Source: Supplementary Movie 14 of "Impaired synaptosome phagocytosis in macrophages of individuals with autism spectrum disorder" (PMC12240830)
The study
The authors grow macrophages from blood monocytes of adults with autism spectrum disorder and typically developed (TD) adults, feed them synaptosomes purified from human iPSC-derived neurons, and measure uptake. They also use siRNA against the surface receptor CD209 to test whether it plays a part.

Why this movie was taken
It belongs to the siRNA experiment, as the sham-treated control (no CD209 or non-targeting siRNA) to compare with siRNA-transfected cells. The cells are macrophages differentiated with M-CSF from one TD donor (TD10). Synaptosomes were labelled with pHrodo Red, a dye that binds proteins non-specifically and fluoresces more strongly in acidic surroundings such as phagolysosomes. This is a single greyscale panel of the Texas Red filter channel (label TxsR); the matching phase-contrast view is a separate movie, so cell outlines are not shown independently here. 20x objective; one image every 9 min for 90 min, starting immediately after synaptosomes were added. Scale bar 10 µm.

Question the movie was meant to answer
How does the pHrodo Red signal in sham-treated macrophages behave over 90 min with synaptosomes, and how does it vary between cells?

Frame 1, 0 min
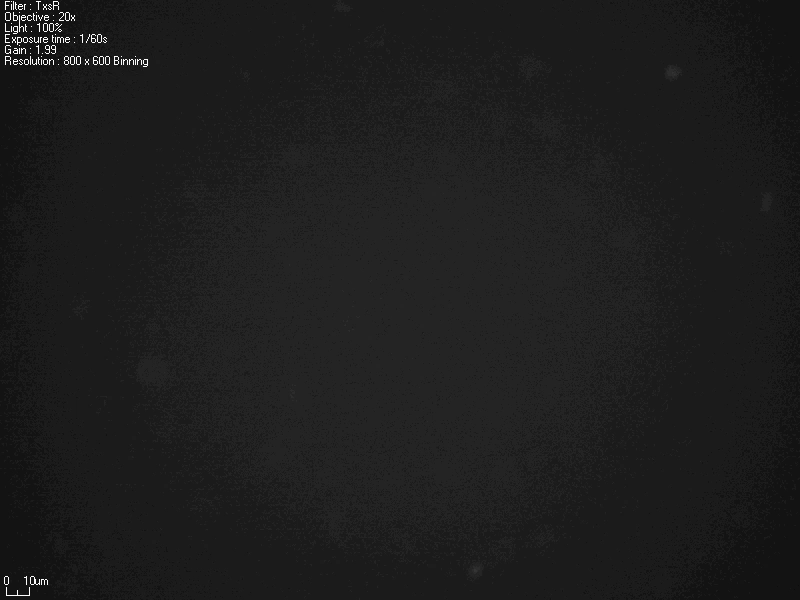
The system is a field of human macrophages, grown from one typically developed donor's monocytes with M-CSF, that have just met synaptosomes, the pinched-off, resealed nerve terminals of iPSC-derived neurons. Macrophages normally bind such particles through surface receptors, push actin-driven membrane around them and seal them into phagosomes. In other work, proton-pumping V-ATPases and fusion with endosomes and lysosomes then drop the phagosome's pH from near neutral to about 5 over minutes to tens of minutes. pHrodo Red on the synaptosome proteins brightens with that drop, so the signal reports cargo reaching an acidic compartment, combining uptake with maturation rather than binding alone. These sham-treated cells keep their normal CD209 and set the baseline for the knockdown.

At 0 min the macrophages hold almost no acidified cargo: the recorded field is nearly dark, and only strong brightening reveals faint cell-sized patches and a few small brighter spots. The patches are probably autofluorescence or weakly fluorescent dye on cells, and the spots could be synaptosome clumps, debris or dead cells, since pHrodo is dim but not dark at neutral pH. The broad central glow is uneven illumination plus background, not uptake. Any later rise within cells can be judged against this start.

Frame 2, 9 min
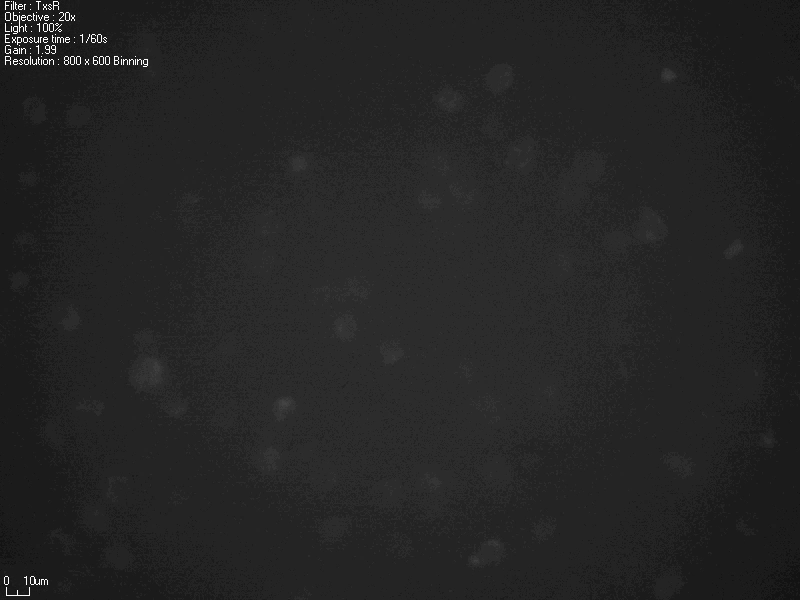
The macrophages may have begun taking up synaptosomes, but most of this first rise cannot yet be credited to acidified cargo. Several dozen cells now stand out faintly from the background, where at 0 min only strong brightening revealed patches. The rise is small and already uneven: most cells carry a weak, diffuse glow, while a few are brighter or hold a concentrated spot. In other macrophages, phagosomes can form and start losing pH within minutes, so 9 min is early but plausible for the first acidified compartments, and the concentrated spots are the best candidates. A diffuse glow could come from many small vesicles that 20x cannot resolve, but also from synaptosomes stuck to the surface or autofluorescence.

Cell-free material argues for caution. Two small pieces of debris have brightened by about half, and the empty background has risen by roughly a quarter. Synaptosomes coating any surface, dye in the medium or better focus could raise cells, debris and background together.

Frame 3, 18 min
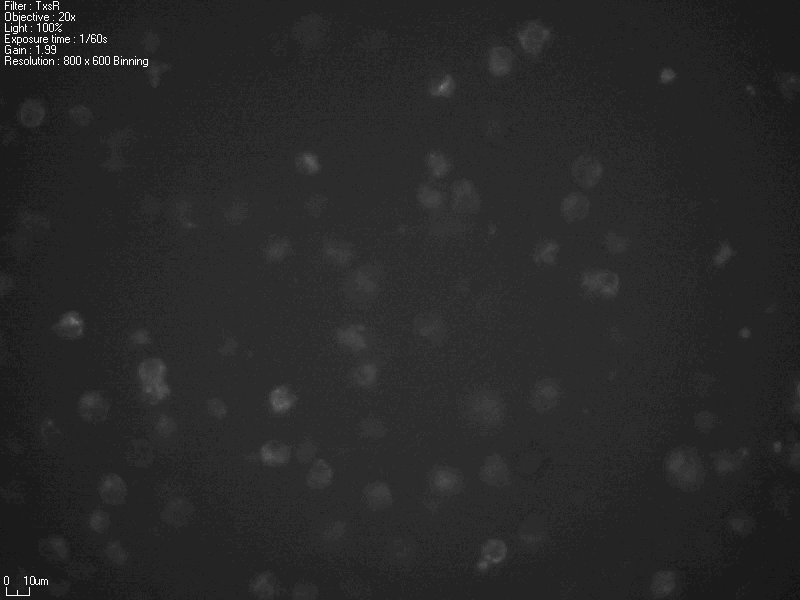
The macrophages probably now hold their first sizeable load of acidified synaptosome cargo, although part of this interval's gain is not specific to them. More cells stand out than at 9 min and many are brighter. Cell-free debris has brightened by a similar factor, a little under twofold, while the empty background has crept up slightly, so synaptosomes settling onto every surface or sharper focus could explain much of the even haze. The matching phase-contrast view fits this: a mottled veil over the cells at 0 and 9 min has cleared, perhaps suspended material settling.

The pattern is better evidence for uptake than the brightness. In the brightest cells the pHrodo Red signal gathers into patches and spots, often to one side or around a darker area. This fits phagosomes losing pH and clustering in the cytoplasm around a nucleus that excludes cargo, although rim-like signal in a few cells could include synaptosomes still bound at the surface.

The cells are also diverging, with a handful well ahead and many still faint. They probably differ in how many synaptosomes they met, in receptor levels or in phagosome maturation speed, which this signal cannot separate. Several cells have shifted position or changed outline, consistent with living, motile macrophages.

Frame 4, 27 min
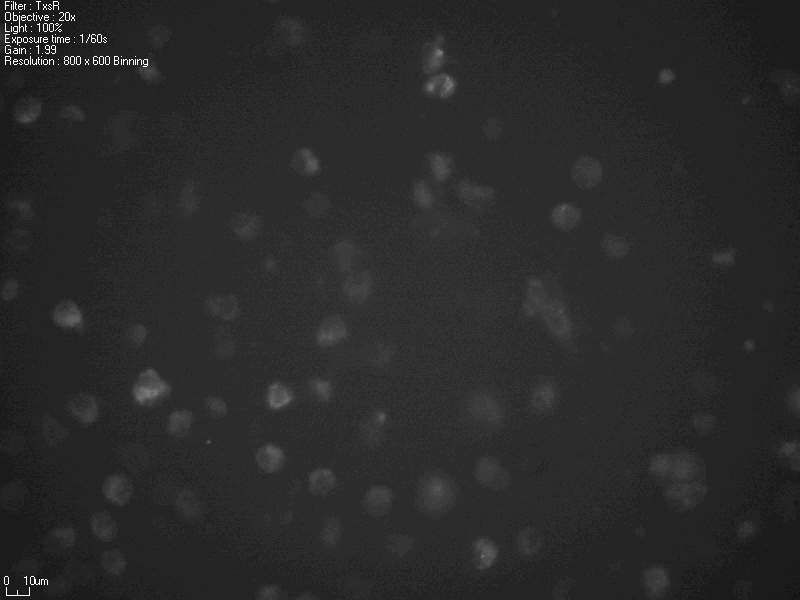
The macrophages keep acidifying synaptosome cargo, and for the first time the gain is clearly theirs: cell-free debris has stopped brightening, while most macrophages that can be followed have gained, typically by about a fifth at their brightest point. The gain is small in most and larger in some. A round cell in the upper right and several already bright cells have brightened further, while other neighbours remain about as faint as at 18 min. In one leading cell near the top, the pHrodo Red signal has grown from a single streak into two lobes flanking a darker gap, which fits more phagosomes turning acidic around a nucleus or vacuole, though rotation or a focus change could contribute.

The cells are also moving and reshaping: two right of centre now appear as an elongated, touching pair, and a trio above the centre has changed outline. Actin remodelling probably drives this, and may bring cells into contact with fresh synaptosomes. Two cells near the top have left their earlier positions and another now lies beside the two-lobed cell; 9 min gaps make identities uncertain, so part of the apparent cell-to-cell variation reflects movement or loose attachment rather than uptake.

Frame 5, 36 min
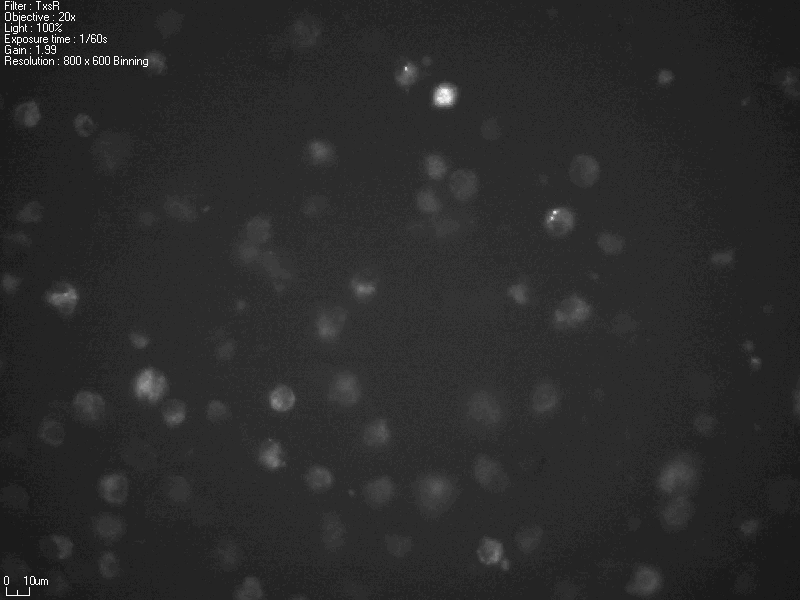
Acidified cargo is now rising steeply in a few macrophages while most of the population changes little. The two-lobed cell near the top has become the brightest in the field, compact and filled with granular pHrodo Red signal. Many phagosomes probably acidified within these 9 min, but the cell also looks smaller, so rounding up may have packed the same cargo into a thicker body, and a dying cell cannot be excluded. Its dark gap has closed, so that gap reflected cell shape or orientation as much as a fixed nucleus or vacuole.

The round cell at upper right shows a different pattern: two sharp spots now stand out against its weak glow, most likely phagosomes or clusters of them maturing ahead of the rest, although surface-bound clumps are possible.

The macrophages remain motile: the touching pair right of centre has separated and shortened, and the top cell's neighbour has moved away. Many faint cells stay faint, widening the spread between cells.

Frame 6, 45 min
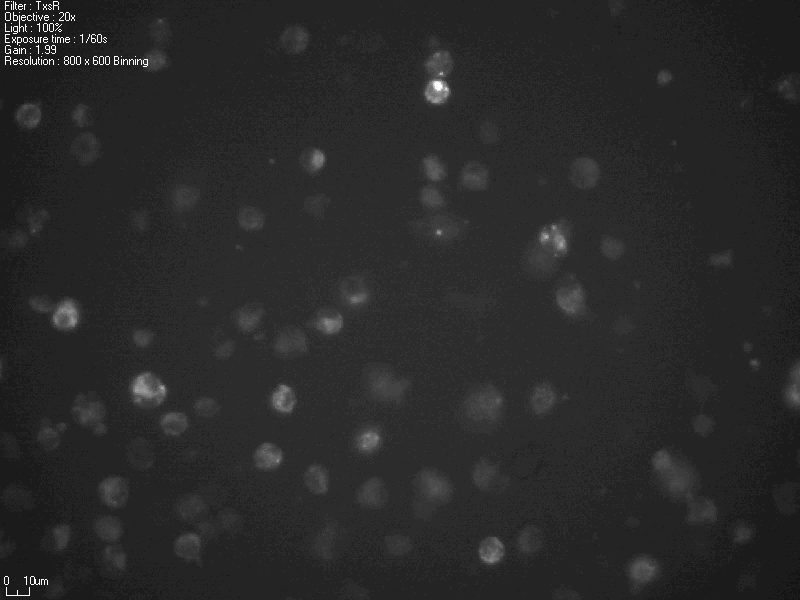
Several macrophages are now concentrating acidified cargo into discrete compartments, while many others stay faint. The round cell at upper right has gone from two sharp spots to several larger patches and has lost its smooth outline. More phagosomes there have probably acidified, and some may have fused or clustered, although the cell's change of shape could also bring existing cargo into view.

The leading cell near the top now shows one large, intense focus within a granular rim around a dimmer interior. This fits a big phagolysosome or a tight vesicle cluster beside a nucleus. Its solid fill at 36 min therefore partly reflected orientation or focus, and it gives no clear sign of dying. A neighbouring macrophage now touches it.

In a few cells left of centre, signal sits in a cap or crescent on one side, suggesting polarized cargo. Two faint, broadly spread cells have each gained a single spot: a distinct one in a cell above the centre and a weaker one at the edge of a cell below the centre. Each is either a first bright phagosome or a bound synaptosome clump.

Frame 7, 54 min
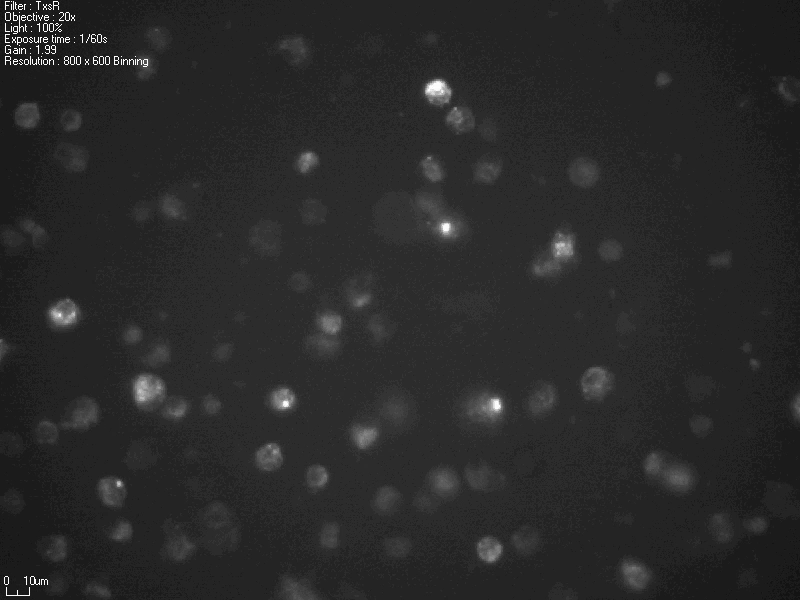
Two faint macrophages have each built up one intensely acidified compartment, so a dim cell is not necessarily an inactive one. In the spread cell above the centre, the single spot of 45 min is now larger and far brighter. The broad cell below the centre has done the same at one edge, within about 2 µm of its weak spot of 45 min. Brightening at nearly the same site favours an acidifying phagosome, or several fusing, over a clump held at neutral pH on the surface, though newly arrived bright clumps are not excluded. Smaller foci have appeared in two cells on the left.

In the upper-right cell, separate patches have packed into one granular mass, probably by vesicle clustering or reorientation; its neighbour has become more compact, with a brighter patch. The top leader looks solid again while its companion has moved from above to below it. Most other cells change little, so the gain remains concentrated in a minority. The dim disc beside the spread cell is not a cell on the dish: in phase contrast it is an out-of-focus ring, so something fluorescent is floating above.

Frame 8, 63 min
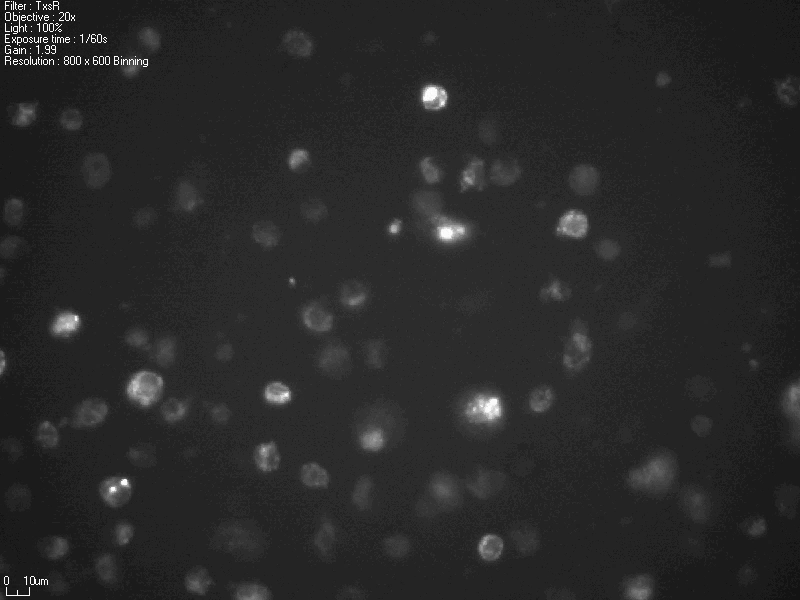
Two macrophages that were faint until recently are now acidifying cargo in many compartments, so their isolated foci at 54 min were the start of a larger rise. The broad cell below the centre had one intense edge focus; bright granules now crowd much of its body, and its total signal has roughly doubled. Such a jump within 9 min suggests many phagosomes maturing nearly together, perhaps after a burst of uptake, although contraction or refocusing could concentrate the signal. The spread cell above the centre has enlarged its focus and gained a second beside it. A small bright body has settled next to this cell from the medium, where it floated out of focus at 54 min. It is about 7 µm across and holds dark granules in phase contrast, more like a small cell or apoptotic fragment than a synaptosome clump, and it arrived already fluorescent, so its brightness does not report uptake by its neighbour.

The lower-left cell now holds two strong foci. The top leader again shows one large bright compartment and a rim around darker areas, so its alternating solid and hollow look probably reflects reorganization or rotation. Its companion has apparently moved away, and the upper-right pair has separated. Many other macrophages remain faint.

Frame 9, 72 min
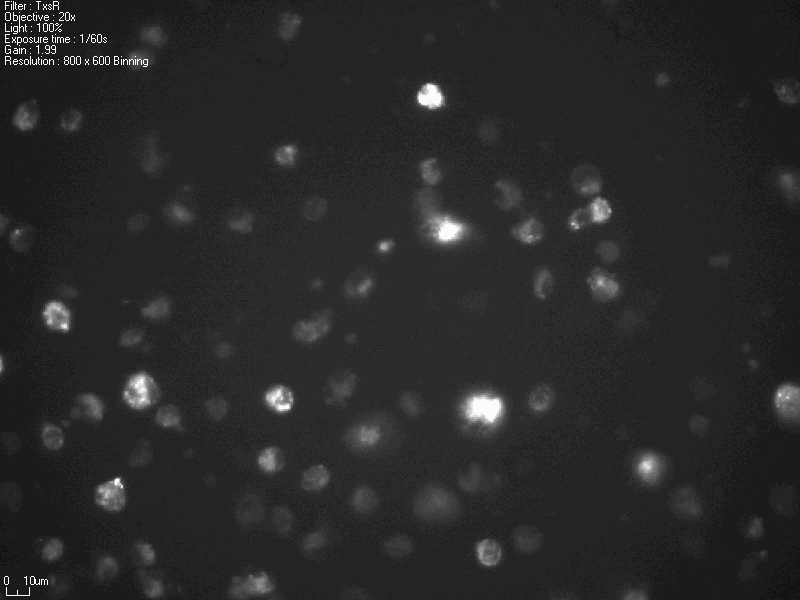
The two late-rising macrophages continue to accumulate acidified cargo, and they now rival or exceed the early leader near the top. In the broad cell below the centre, granules that were separate at 63 min have become one intense mass with a dimmer margin on one side. Phagosomes there are probably still acidifying while they cluster or fuse, but the signal is near the camera's ceiling, so merging may be only apparent and further gain would be hidden. The spread cell above the centre likewise shows one larger focus in a granular surround. The small bright body beside it has shifted away without obvious brightening, so it has not been engulfed.

The round upper-right cell is replaced by a two-lobed, granule-rimmed body with a dark gap, either one cell stretching or two touching. At lower right, two macrophages that lay side by side at 63 min now form one compact outline in phase contrast; their diffuse signal has become a bright core, probably because the loaded bodies overlap. Several left-side cells gain modestly; many others remain faint.

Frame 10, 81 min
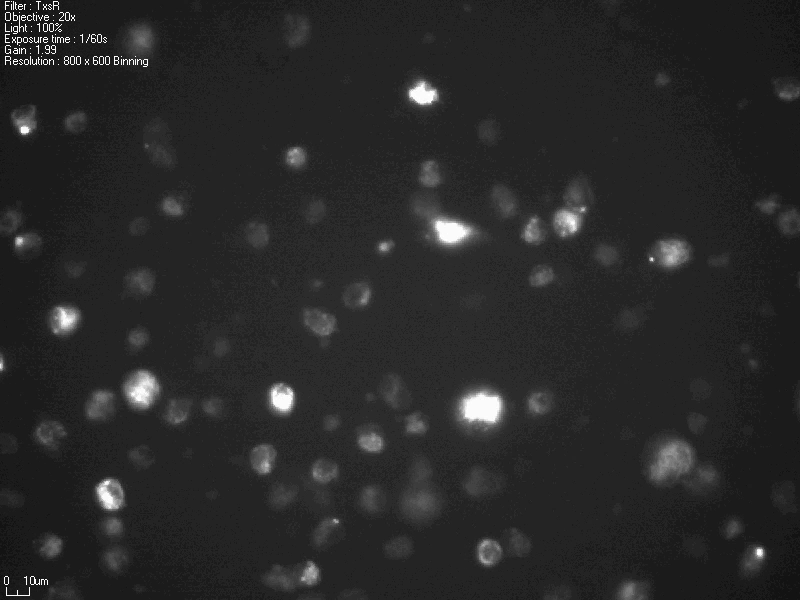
New macrophages are still producing their first intense acidified compartments after 80 minutes, so entry into this phase is staggered between cells. Single bright foci now mark a cell at upper left, one at the left edge and one at lower right; each is probably a maturing phagosome or vesicle cluster, though bound clumps are possible. In the spread cell above the centre, the focus and its granular surround have become one intense mass in a tapered body. This cell, the top leader and the broad cell below the centre are at or near the camera's ceiling, so their further gain cannot be read.

The overlapping lower-right pair now gives a broad, granular, dimmer signal, so its bright core at 72 min was mostly stacking or focus, not new acidification. A large loaded cell has arrived at right, probably the granular one that lay about 30 µm further inward at 72 min and is now gone from there. In phase contrast a second macrophage touches it, yet that partner's body carries almost no pHrodo Red signal, so contact and shared surroundings do not ensure loading. The bright cell at the right edge has left the field. Many macrophages remain faint.

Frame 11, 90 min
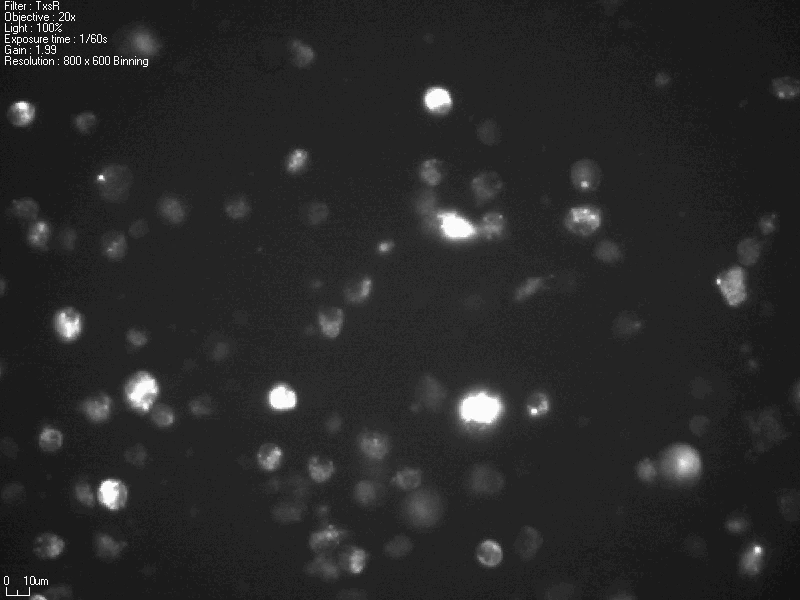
After 90 min the macrophages are still starting new acidified compartments, with no sign of a shared plateau. The cell beside the saturated broad cell below the centre now holds two sharp foci, and a large faint cell at upper left has a single bright one. A faint upper-right macrophage carries one too, but a spot lay at its border with a brighter neighbour at 81 min, so this may be a bound clump that was engulfed or simply moved. That neighbour now shows several discrete foci, probably phagosome clusters.

The top leader has rounded up, its cargo filling all but a dimmer cap. The loaded cell at right has moved further outward and left its unlabelled partner behind; its edge spot went with it, so the spot is attached or internal. The lower-right macrophages have pulled apart into a dim one and a bright one whose smooth glow is probably defocus, since the bright body looks raised in phase contrast.

Overall, sham-treated cells show rising but very uneven acidified cargo: a few saturate, more gain foci, many stay faint, and phase contrast shows several macrophages with no signal above background. Encounter, uptake or maturation could explain the spread; this signal cannot separate them.

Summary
Macrophages bind synaptosomes, enclose them in phagosomes and acidify these by proton pumping and fusion with endosomes and lysosomes. pHrodo Red brightens as pH falls, so signal reports uptake and maturation together. Here, TD10 macrophages began almost dark at 0 min and gained weak, mostly diffuse signal by 9 min; by 18 min the brightest showed patchy cargo. Cell-free debris also brightened up to 18 min, so part of that early rise is not uptake. From 27 min the gain was specific to cells, and by 36 min a few had pulled ahead, led by a cell near the top. By 45 min several held discrete bright compartments, and two faint, spread cells, above and below the centre, each had a first spot. Between 54 and 72 min those two went from one intense focus to signal throughout much of the body, probably as many phagosomes matured or clustered. New foci still appeared at 81 and 90 min. Many macrophages moved or changed shape, and many stayed faint.

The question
The movie answers this partly. In sham-treated cells the pHrodo Red signal rises over 90 min; total cell-associated signal grows nearly fourfold from 27 to 90 min, while debris and background level off and then fall slightly. Before 27 min, debris and background rise too, so the starting slope is unreliable. The rise is gradual in many cells, abrupt in some and negligible in others. Timing, final brightness and pattern all vary: 45 min shows the early leaders, 72 min the late risers, and 90 min near-saturated cells beside faint ones. At 90 min about a tenth of the detected objects hold roughly half the signal, probably an underestimate because the brightest saturate. New foci at 90 min give no sign of a shared plateau. Focus shifts, overlapping cells and movement limit tracking. This is one field from one donor, without knockdown, so it cannot test CD209.

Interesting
First, two macrophages stayed faint for about 36 min, gained one weak spot by 45 min that became intense at 54 min, then filled with signal by 63 to 72 min. First contact might prime further uptake, or earlier cargo might acidify together. The sequence is clear, its cause unknown. Imaging every minute with a pH-insensitive second label on the synaptosomes would separate uptake from acidification; bafilomycin would test proton-pump dependence.

Second, some macrophages stayed faint, and several visible in phase contrast had no detectable signal, while others saturated. One unlabelled cell even touched a heavily loaded one at 81 min, so exposure time and place alone cannot easily explain the spread. Such cells might lack receptors, meet fewer synaptosomes, acidify poorly or be unhealthy. I am confident of the difference, not its source. Viability dye, receptor staining and LysoTracker on the same cells would help.

Third, cell-free debris brightened about two- to threefold in the first 18 min. Synaptosomes may have coated it, or focus may have settled. If coating is the cause, the early diffuse glow on macrophages may be partly bound, unengulfed cargo. Cytochalasin D, which blocks engulfment, and cell-free wells would show how much.

